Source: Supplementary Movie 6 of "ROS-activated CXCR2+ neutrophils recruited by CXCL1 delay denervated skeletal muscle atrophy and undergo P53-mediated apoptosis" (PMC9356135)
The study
The authors cut the sciatic nerve on one side in mice, which denervates the gastrocnemius (calf) muscle without injuring it directly. They ask whether neutrophils are involved in what happens to the muscle afterwards.

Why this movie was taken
It is one of a series of live recordings at different times after nerve transection; this one is at 3 days (label Den(3d)). The exposed gastrocnemius of an isoflurane-anaesthetised mouse was filmed by spinning-disk confocal intravital microscopy. Blue is anti-Ly6G antibody, marking neutrophils; red is anti-PECAM-1, marking blood vessel walls. Green albumin was used as a flow tracer in related recordings; it is not stated whether it was given here. The mice are probably wild-type C57BL/6, but this is not stated for this movie. Single panel. A yellow arrow is drawn on the image; its meaning in this movie is not given. Scale bar 10 µm. Frame interval and duration are not stated, and no running clock is printed.

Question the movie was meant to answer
3 days after denervation, where are Ly6G-labelled cells relative to the muscle's vessels, and how, if at all, do they move?

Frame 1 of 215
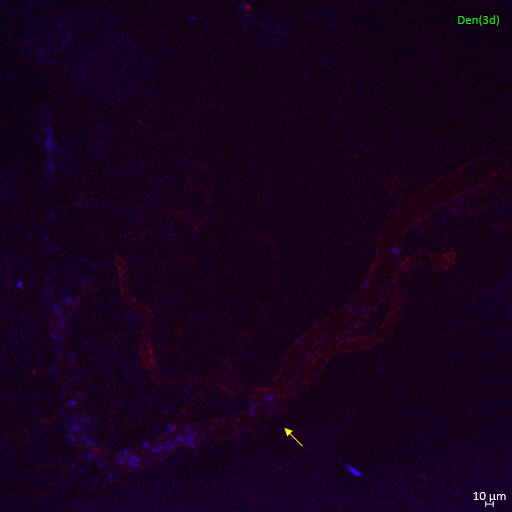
The gastrocnemius is supplied by a branching bed of vessels, lined by endothelial cells that join one another through PECAM-1, among other adhesion molecules. Neutrophils normally pass through with the blood. In inflamed tissues, they slow on selectins, arrest through integrins and crawl through the wall, mostly in postcapillary and collecting venules (PMC5438556). Cutting the sciatic nerve silences the muscle fibres without wounding them, so the test is whether the loss of nerve input alone makes these vessels hold neutrophils or let them out.

At three days, Ly6G-labelled cells are already present and unevenly distributed. Anti-PECAM-1 outlines a trunk about 30 µm wide beyond the fork and 40–50 µm below it, venule-like in calibre though not proven to be a vein, with narrower branches. Only scattered, roughly cell-sized Ly6G spots lie along its wide part, but they gather where it narrows near the arrow and crowd into clumps along its fainter continuation. A further Ly6G-positive band runs up one side of the field where PECAM-1 is barely detectable, so these cells may be in tissue or in a poorly labelled or out-of-focus vessel. A few bright, isolated signals lie away from any visible wall. This pattern suggests local retention or perivascular accumulation, but one still cannot separate adherent, flowing and extravasated cells.

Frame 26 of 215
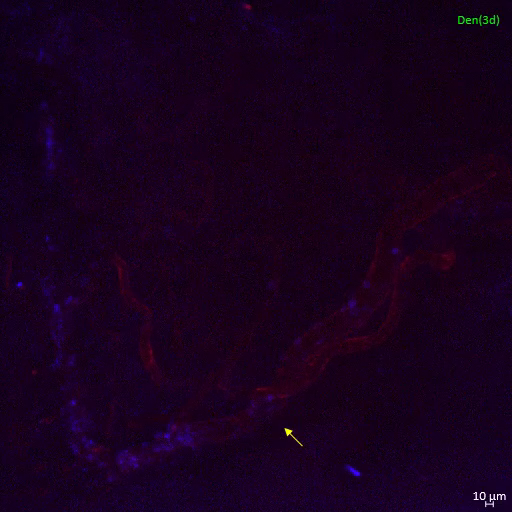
Most Ly6G-labelled cells are now held in place rather than carried with the blood. The clumps along the trunk's fainter continuation, and several single cells on its wide part, keep almost the same positions across sampled frames, as firmly adherent or already extravascular cells would. In the wide trunk, a bright Ly6G spot appears next to the PECAM-1-lined wall around frame 13 and is still there at frame 26, close to a cell that was already stationary. This looks like a newly arrested neutrophil, although one that crawled in or came into focus is possible. Another spot, lower in the trunk at frame 9, is gone by the next sampled frame, as expected if it was passing through.

In other inflamed venules, β2 integrins binding endothelial ICAM-1 provide this hold; here that is a guess. No cell is seen crossing the wall. The isolated bright signals stay fixed, so they could be settled cells or antibody aggregates, and do not show tissue migration.

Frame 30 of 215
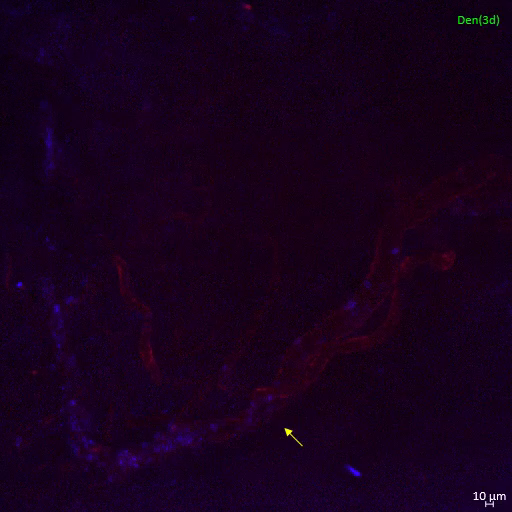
The vessel bed is holding one set of neutrophils while others change place. The Ly6G-labelled cells on the trunk's wide part, including the suspected new arrest, stay put, which supports firm adhesion there. Further along the trunk, the dense cluster loosens and changes outline, and a separate Ly6G spot now lies about 25 µm from it toward the arrow. Neutrophils may be crawling or detaching within the cluster, or others arriving from the blood. A faint spot on a narrow side branch is lost and another appears lower on it, where transit or brief lodging is plausible. A further spot appears outside the side band, away from any clear wall.

These changes all appear in one step at frame 30, after four essentially unchanged frames, so the cells' paths are unresolved. Repeated frames also mean that persistence here rests on fewer independent observations than the count implies. The PECAM-1-marked walls keep their position and sharpness through the step, so a shift of the whole tissue or of focus is an unlikely cause, although single cells could still move in depth. No wall crossing is visible.

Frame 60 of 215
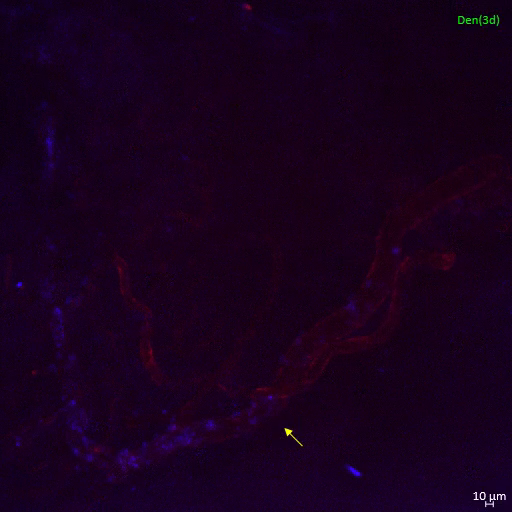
The vessel keeps most of its neutrophils in place over this interval, with turnover among only a few. On the wide trunk, the established Ly6G-labelled cells hold their positions, and the two main clumps further along persist with only modest changes in outline. Cells drifting freely with the blood would not stay like this, so firm adhesion or perivascular lodging remains the best reading.

On the continuation, the spot that appeared at frame 30 between the main clump and the arrow keeps its site and roughly doubles in brightness by about frame 49. It is probably one cell lodging there, then moving further into the plane or joined by another. The spot low on the side branch is gone by frame 37, so it was present for a single step, as in transit or very brief lodging. The spot outside the side band stays.

PECAM-1 now traces the trunk's continuation a little more clearly, and many clustered cells overlie it, concentrated toward one side. This strengthens their link to the vessel, but a single optical plane cannot tell lumen from outer wall. No crossing or sustained crawling is visible.

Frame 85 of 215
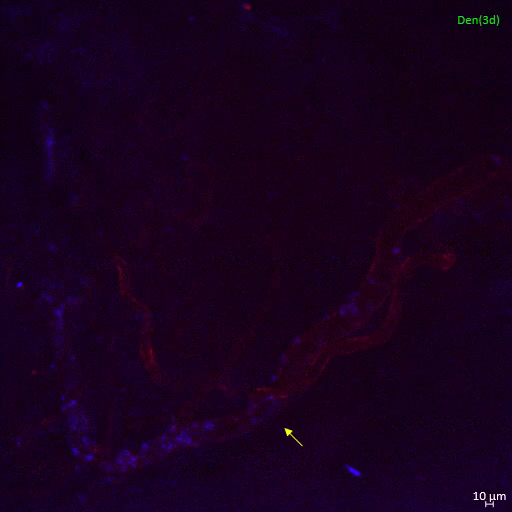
The trunk is still holding most of its neutrophils, and the wide part, sparsely occupied until now, is gaining some. The single Ly6G-labelled cell near the fork stays fixed. Lower down, one established spot becomes a small group of about three by frame 85, and more distinct spots line the PECAM-1-marked wall facing away from the parallel narrow vessel. Not every arrival lasts: around frames 66–71 one bright spot appears on the trunk between the small group and the arrow and another brightens at the edge of the group, and by frame 73 the first is gone and the second faint, as brief lodging would look. The group probably also includes newly arrested cells. An adherent neutrophil could help to catch others beside it, because L-selectin binds PSGL-1 on other leukocytes (PMC5437312), but here that is a guess.

Along the poorly outlined side band, an elongated Ly6G-positive cluster dims modestly between frames 68 and 73, leaving mainly its upper end bright. Cells may have left or shifted depth. A small spot just outside the trunk's continuation also dims around then, while the main clumps there and at the bend persist. Retention with slow local exchange fits best; neither a continuous crawling path nor a wall crossing can be followed.

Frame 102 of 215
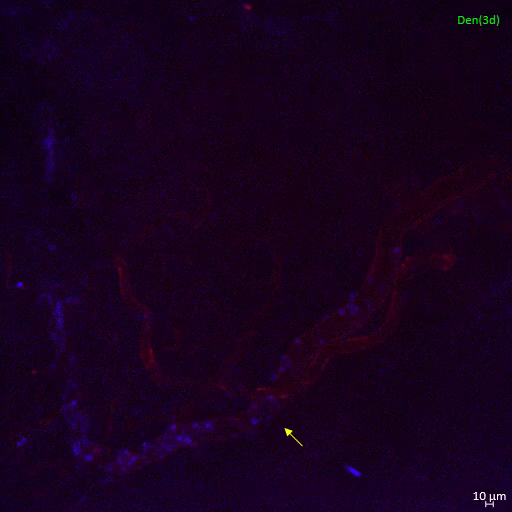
The vessel bed keeps holding its neutrophils, and the exchange is now clearest along the side band. By about frames 90–91 Ly6G signal brightens at the band's small T-shaped junction and just below it, and by frame 102 the column beneath is brighter too, reversing the dimming noted earlier. Because this column bends into the trunk's crowded continuation, the band is more likely a deeper or poorly PECAM-1-labelled vessel than free tissue. Arriving cells or a small local depth change could each explain the refilling.

On the wide trunk the small group is still there but its members are spaced differently, and two or three cells now sit together on the wall above the arrow, consistent with short crawling or local recruitment. At frame 102 one cell at the bend and another outside the band look elongated. The second has kept its site since frame 30 and was already drawn out around frame 78, so its shape changes without carrying it anywhere. A spot just past the arrow brightens in place. The main clumps persist, and no cell is seen crossing the wall.

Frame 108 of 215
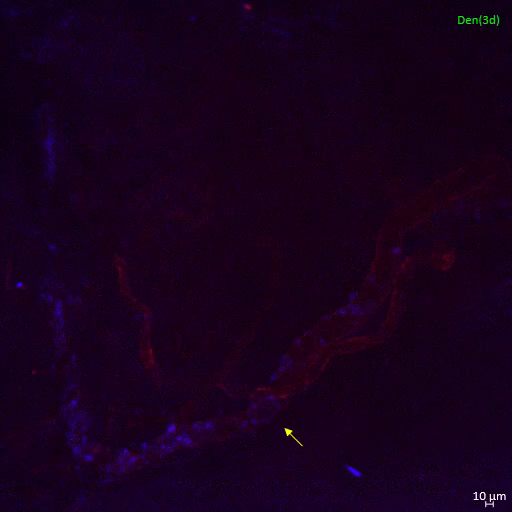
The bed still retains most of its neutrophils, with only a few changing, all in one step at about frame 108 after essentially unchanged frames. The Ly6G-labelled cell outside the side band is gone after holding one site since frame 30, so it was lodged for many independent images before it left or sank out of the plane. This is the clearest loss so far of a long-held cell. The elongated cell at the bend now looks more compact, as a crawling or settling cell changing shape might.

On the trunk's continuation, a cell already on the edge becomes distinctly brighter, either because another neutrophil joined it or because it came into focus. Just past the arrow, the spot that was bright at frame 102 dims by about half but keeps its site, and a second dim spot lies roughly 10 µm further along the continuation, suggesting a neighbour or a short exchange. The PECAM-1-marked walls stay in register, so movement of the whole tissue does not explain these changes. The main clumps and most trunk cells hold; no wall crossing is visible.

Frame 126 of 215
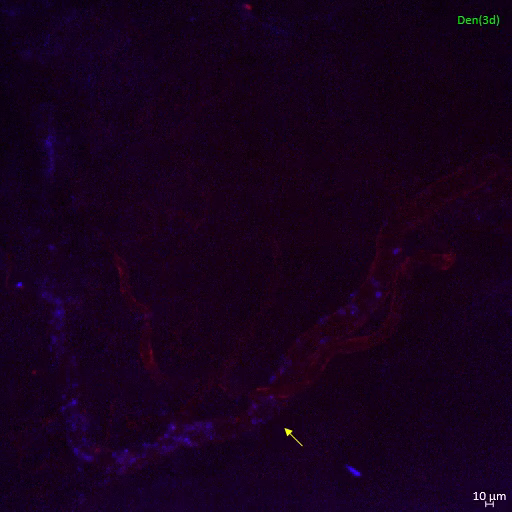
The trunk goes on capturing neutrophils while keeping most of those it already holds. Between the fixed cell near the fork and the established small group, a Ly6G spot appears between the PECAM-1-lined walls around frame 114 and is bright by frame 120. It remains at frame 126, so it is probably a cell that arrested there. The fainter spot beside it on the wall sharpens in the same period but is not new: a dim cell has been followed at nearly this place since the first frame. The vessel outlines stay in register, so a general focus change is unlikely to have created the bright one.

On the continuation, the edge cell that brightened at frame 108 dims by frame 114 but stays above its earlier level. Its peak was therefore short-lived, as if a second neutrophil had lodged briefly or the cell had moved through the plane. The neighbouring clump persists but its cells are rearranged, and the few cells near the arrow also change spacing, consistent with short crawling or exchange within a retained population.

The side band's upper column now resolves into separate spots, and cells at the bend follow its curve, supporting a vessel-associated position. No wall crossing is visible.

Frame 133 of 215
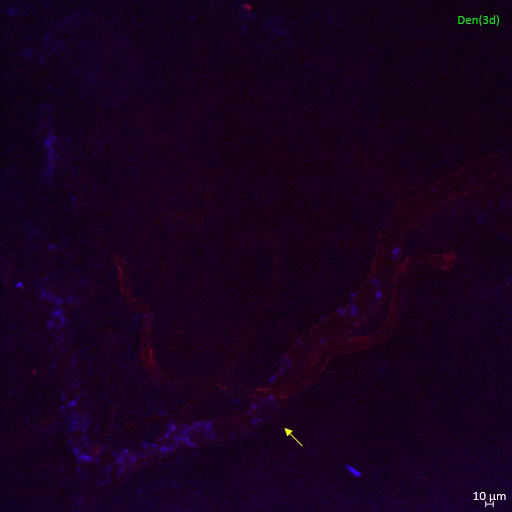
The trunk is keeping the neutrophil it recently captured, while the side band rearranges again. The bright Ly6G-labelled capture between the fork and the small group is still in place at frame 133, which supports arrest over passing flow, and the fainter, longer-held cell beside it stays too. The fixed cell near the fork, the small group, the cells by the arrow and the main clump on the continuation also hold.

In the side band's upper column, the lower spots fade between frames 131 and 132, leaving a tight group of several cells just below the T-shaped junction. Cells at the bend, which had followed its curve, now look more gathered at its lowest point. Detached cells, short crawling within the vessel or a small local depth change could each explain this. The change comes in one step after nearly identical frames, so no cell's path or direction can be read. Exchange thus remains local within a retained population, with no visible wall crossing.

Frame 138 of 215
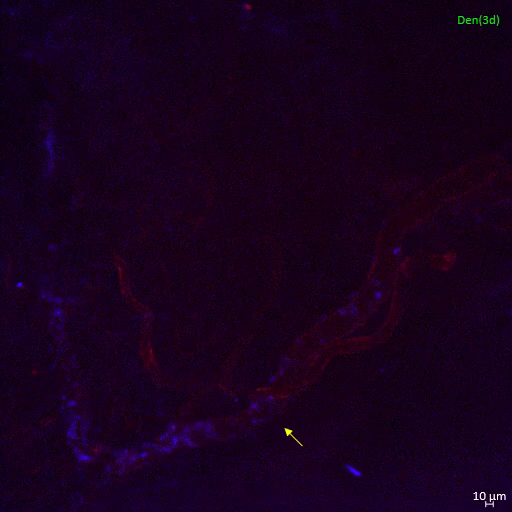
The vessel bed still retains its neutrophils, and the lower part of the side band now looks more like a vessel lined by them. After little change through frame 137, at frame 138 the hazy Ly6G patch above the bend resolves into a chain of cells following its curve. The column higher up, below the tight group at the T-shaped junction, remains as dim as at frame 133, so the cells lost from view there have not returned.

On the continuation, the main clump remains but its outline is more broken. A compact bright spot appears nearer the bend, on the stretch between the main clump and the bend, where little signal lay before, so a cell may have lodged or shifted there. Another small spot appears near the side branch. On the trunk, the fixed cell near the fork, the bright recent capture and the fainter wall cell beside it all hold. The PECAM-1 outlines are unchanged apart from noise, so refocusing of the whole field does not explain the new spots. No crawling path or wall crossing is visible.

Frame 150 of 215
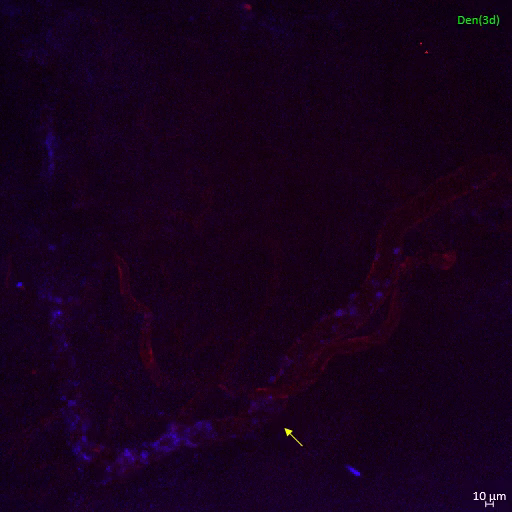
The trunk remains about as crowded with neutrophils as at frames 114–126, so the earlier gain has levelled off, still without visible flow-through or exit. At frame 150 two new Ly6G-labelled spots lie between the fork and the established small group, one on the wall and one beside the bright capture, which holds with the fainter wall cell. One member of the small group is about twice as bright, and further spots lie along the same PECAM-1-lined wall. New arrests are possible among them, but one step cannot show that they last.

On the continuation, the compact spot that appeared near the bend at frame 138 stays. The stretch around it fills from a broken patch into a compact cluster between frames 142 and 144 and remains filled, suggesting cells regrouping or joining along the vessel. The side band's column stays dim through frame 144, then returns as a chain of spots at frame 150; cells refilling it and a local depth change are both possible. The small spot near the side branch disappears; its route is unresolved.

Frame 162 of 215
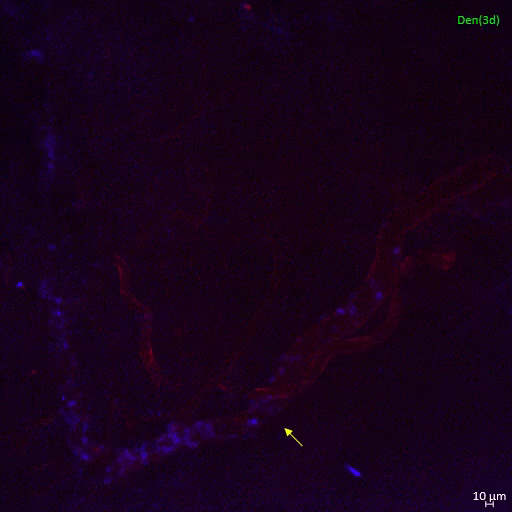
The bed continues to retain neutrophils, and the clearest change is a marked brightening of a cell already held just past the arrow. The Ly6G-labelled spot there has kept its site on the edge of the continuation since well before this interval, at its dimmest at frame 150. It rises in two steps, at frames 156 and 162, to roughly three to four times that brightness. A resident cell joined by another, or one settling further into the plane, would look like this; it need not be a new arrival at a bare wall.

On the trunk, the fixed cell near the fork, the bright recent capture and the small group all hold, but the two spots new at frame 150 between the fork and the group are gone by frame 156. The gain I described there was thus brief, as in short lodging or passage through the plane.

The side band's column persists, with extra signal curving away at its T-shaped junction from frame 156 onward, as cells lining a branch might. The main clumps stay in place, and no cell is seen crossing the wall.

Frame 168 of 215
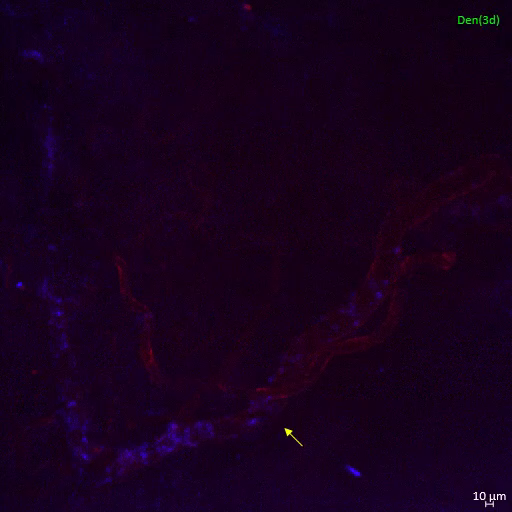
The trunk exchanges a few neutrophils while most stay held, which fits adhesion that can be reversed for individual cells. After essentially unchanged frames through 166, the brightest Ly6G-labelled member of the small group has faded by frame 168, and a distinct spot lies roughly 20–25 µm away, near the opposite PECAM-1-lined wall. One cell could have crawled there, or one may have detached as another arrested; no path links them. A further spot appears beside the bright recent capture, at a site also briefly occupied at frame 150. The capture stays put, as does the fixed cell near the fork, now somewhat dimmer.

Just past the arrow, the cell that brightened over frames 156–162 keeps its position but is dimmer and slightly elongated, as expected of a held cell changing shape or one that has lost a neighbour. The main clumps and the side band persist. Faint new spots outside the trunk could be cells in tissue or in unlabelled vessels. The PECAM-1-marked walls stay in register across the step, so these exchanges are not produced by the whole field moving. No wall crossing is visible.

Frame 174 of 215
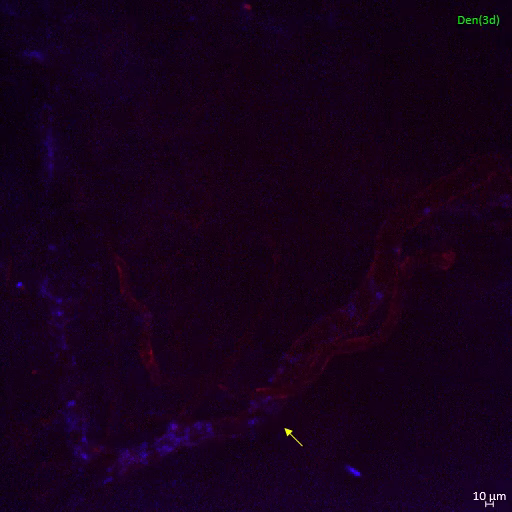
The trunk keeps most of its long-held neutrophils while its most recent occupants prove short-lived. At frame 174, after near-repeats through 173, the spot that had appeared near the opposite wall and the one beside the bright recent capture are both lost. Brief lodging followed by release fits, and so does a cell leaving the focal plane. This weakens my suggestion that a cell crawled across the trunk and settled there.

The bright capture holds. The fixed cell near the fork keeps its site but is much dimmer, well under half its brightness around frame 138, the latest point in a steady decline. A Ly6G-labelled spot now sits beyond the fork on the PECAM-1-marked wall, where none was evident at frame 168. It may be a neutrophil just arrested or rolling past, but one appearance cannot show adhesion.

The cell just past the arrow keeps its position and looks more compact, so its elongation did not lead to visible crawling. The main clumps and side band persist. The vessel walls do not shift in this step, so any loss of focus would have to be local to single cells; no wall crossing is visible.

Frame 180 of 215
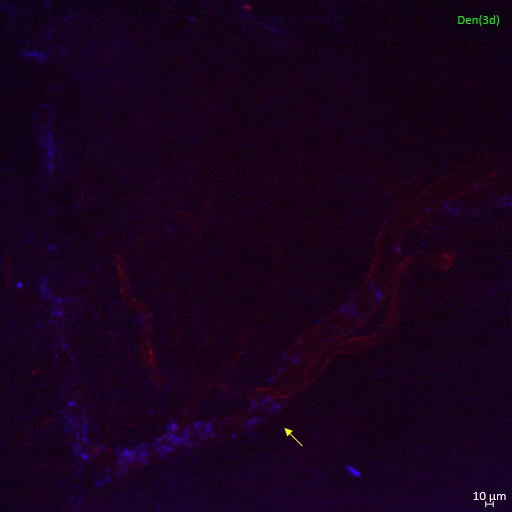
The trunk keeps most of its long-held neutrophils, but the Ly6G-labelled spot beyond the fork does not establish itself as a firm arrest. It stays through frame 176 and has faded to less than half by 180, while a dim Ly6G patch appears about 25 µm farther from the fork, just outside the sharper PECAM-1-lined wall. Release of one cell and arrival of another, a short crawl or a depth change could all produce this, and the patch's position alone is not evidence of exit.

The bright capture holds. The cell near the fork is still at its site but stays at about half the brightness it had at frames 156–162, so its dimming at frame 174 was not a momentary loss of focus; it is either sinking slowly from the plane or beginning to leave. Near the arrow, the clustered cells resolve more separately, while the cell just past it dims in place.

On the continuation, the clump nearest the bend gains a bright, compact centre, as cells gathering would. The side band's column thins below its junction, where two spots persist. PECAM-1-marked walls hold their position and sharpness; no wall crossing is visible.

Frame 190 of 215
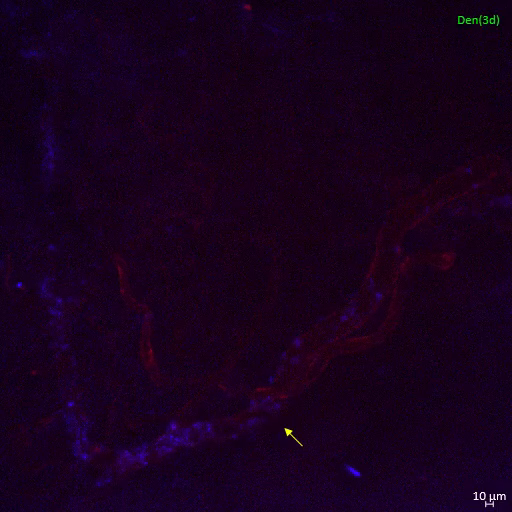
The trunk still holds most of its established neutrophils and shows two brighter cells. After little change through frame 185, a bright Ly6G-labelled spot is present by 187 on the PECAM-1-lined wall about 60 µm from the small group toward the arrow, at a site where a dim cell sat for most of the earlier movie. A member at the near edge of the small group also brightens. A cell that arrested from flow or crawled in would look like this, but so would one returning into the plane. The bright capture holds, and the hazy signal between the capture and the group resolves into separate spots. The cell near the fork remains dim.

Beyond the fork, the patch just outside the wall largely fades while a spot appears inside the trunk about 50 µm away. No path links them, and the patch's loss gives no support to an exit there.

The clump nearest the bend loses its compact bright centre, so that gathering was transient, while the side band fills again just above the bend. The PECAM-1-marked walls are unchanged, and no wall crossing is visible.

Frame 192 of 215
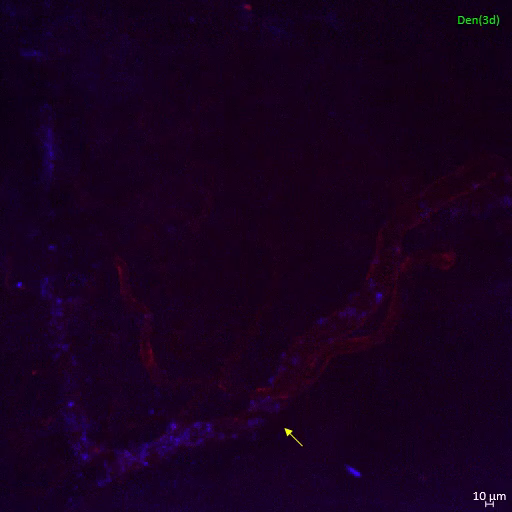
The trunk retains most of its long-held neutrophils but does not keep its newest one. The Ly6G-labelled spot that appeared on the wall between the small group and the arrow by frame 187 is gone by 192, and the brightened edge of the small group has dimmed, so any gain there was a brief lodging or a passage through the plane. Another spot now sits on the same wall roughly 35 µm nearer the small group and the fork. A crawling cell or a separate arrival are both possible, with no path to decide. The spot inside the trunk beyond the fork is also lost, as expected if it was passing through.

The bright capture holds and is brighter, as do the cells by the arrow, while the cell near the fork fades further. On the continuation, the main clump stays put but its cells now ring a darker centre, suggesting local rearrangement or a slightly different depth. A small Ly6G spot appears about 30 µm outside that clump; it could be in tissue or in an unlabelled vessel, and no cell is seen crossing the wall to reach it.

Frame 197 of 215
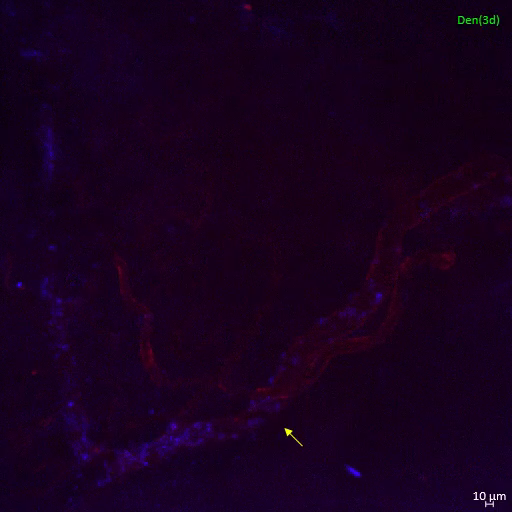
The bed shows no resolvable exchange of neutrophils over this interval. The bright capture on the trunk, the small group, the cells by the arrow and the chain along the side band all keep their places, and the main clump on the continuation still rings its darker centre. The small Ly6G-labelled spot outside that clump also stays where it was, without extending or moving deeper into the muscle, so it gives no sign of a migrating cell and its link to the vessel remains open.

This stillness fits firm adhesion or perivascular lodging, but it adds little new support, because these frames look like near-repeats of one another and differ mainly in noise. For the same reason, the cell now lying nearer the fork along the trunk wall cannot yet be called a lasting arrest. No crawling or wall crossing is visible.

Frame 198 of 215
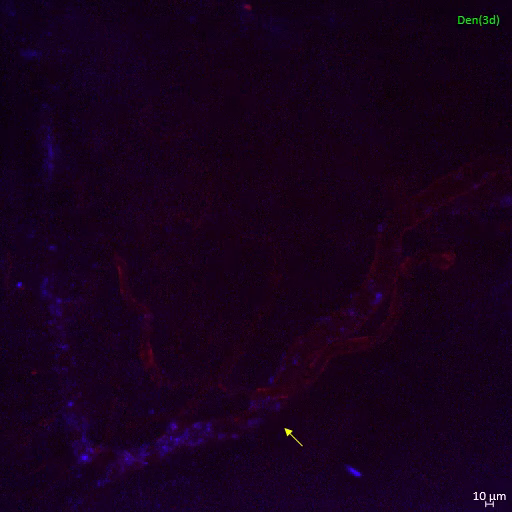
The bed keeps its main neutrophil population while a few positions change occupancy in one step. At the lowest point of the bend, a Ly6G-labelled cell already in place becomes distinctly brighter and more compact. Another neutrophil may have lodged against it, or it may have come into focus; a single step cannot show recruitment.

On the trunk, a Ly6G spot appears on the PECAM-1-lined wall just beyond the fork. The spot I flagged at frame 192, on the wall between the small group and the arrow, fades to haze, so a lasting arrest there now looks unlikely. A spot between the bright capture and the small group is lost as well. The appearance and the losses are too far apart, with no path between them, to call this one cell crawling. The cell near the fork is now barely above background.

The bright capture, the cells by the arrow and the main clump hold. The small spot outside that clump also stays put, giving no sign of migration. PECAM-1-marked walls stay in register; no wall crossing is visible.

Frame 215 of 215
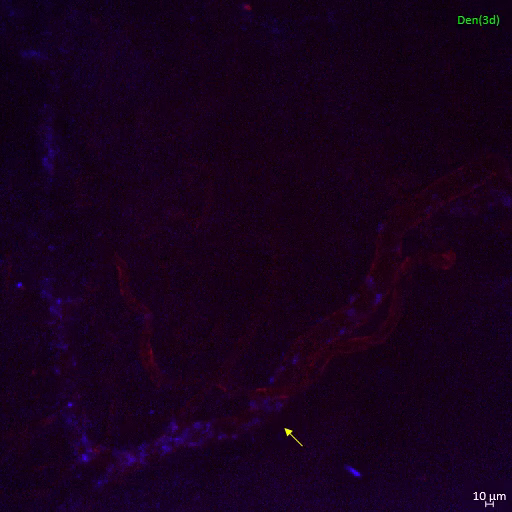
The bed ends the movie still holding its main neutrophil population, with local turnover at the bend and on the trunk. At the bend, the Ly6G-labelled cell that brightened at frame 198 keeps its place, so it is probably lodged there. Signal beside it gathers into a compact patch by frame 204, then thins by 212, as a briefly lodged neighbour or a local depth change would produce.

On the trunk, the bright capture holds, and the wall cell beside it brightens at frame 204 and stays above its earlier level. A cell just above the arrow is also brighter. New arrests beside residents are possible, but residents moving into the plane would look the same. The spot beyond the fork remains, slightly dimmer, while the cell near the fork, held for most of the movie, is barely detectable. The main clump, the cells by the arrow and the small spot outside the clump stay put.

Overall, most spots that could be followed for long moved less than 5 µm, the range scored as stationary in other muscle venules (PMC4007766). This movie supports vessel-associated retention three days after denervation, with some reversible lodging. It resolves no sustained crawling and no wall crossing, and alone cannot show that denervation caused the retention.

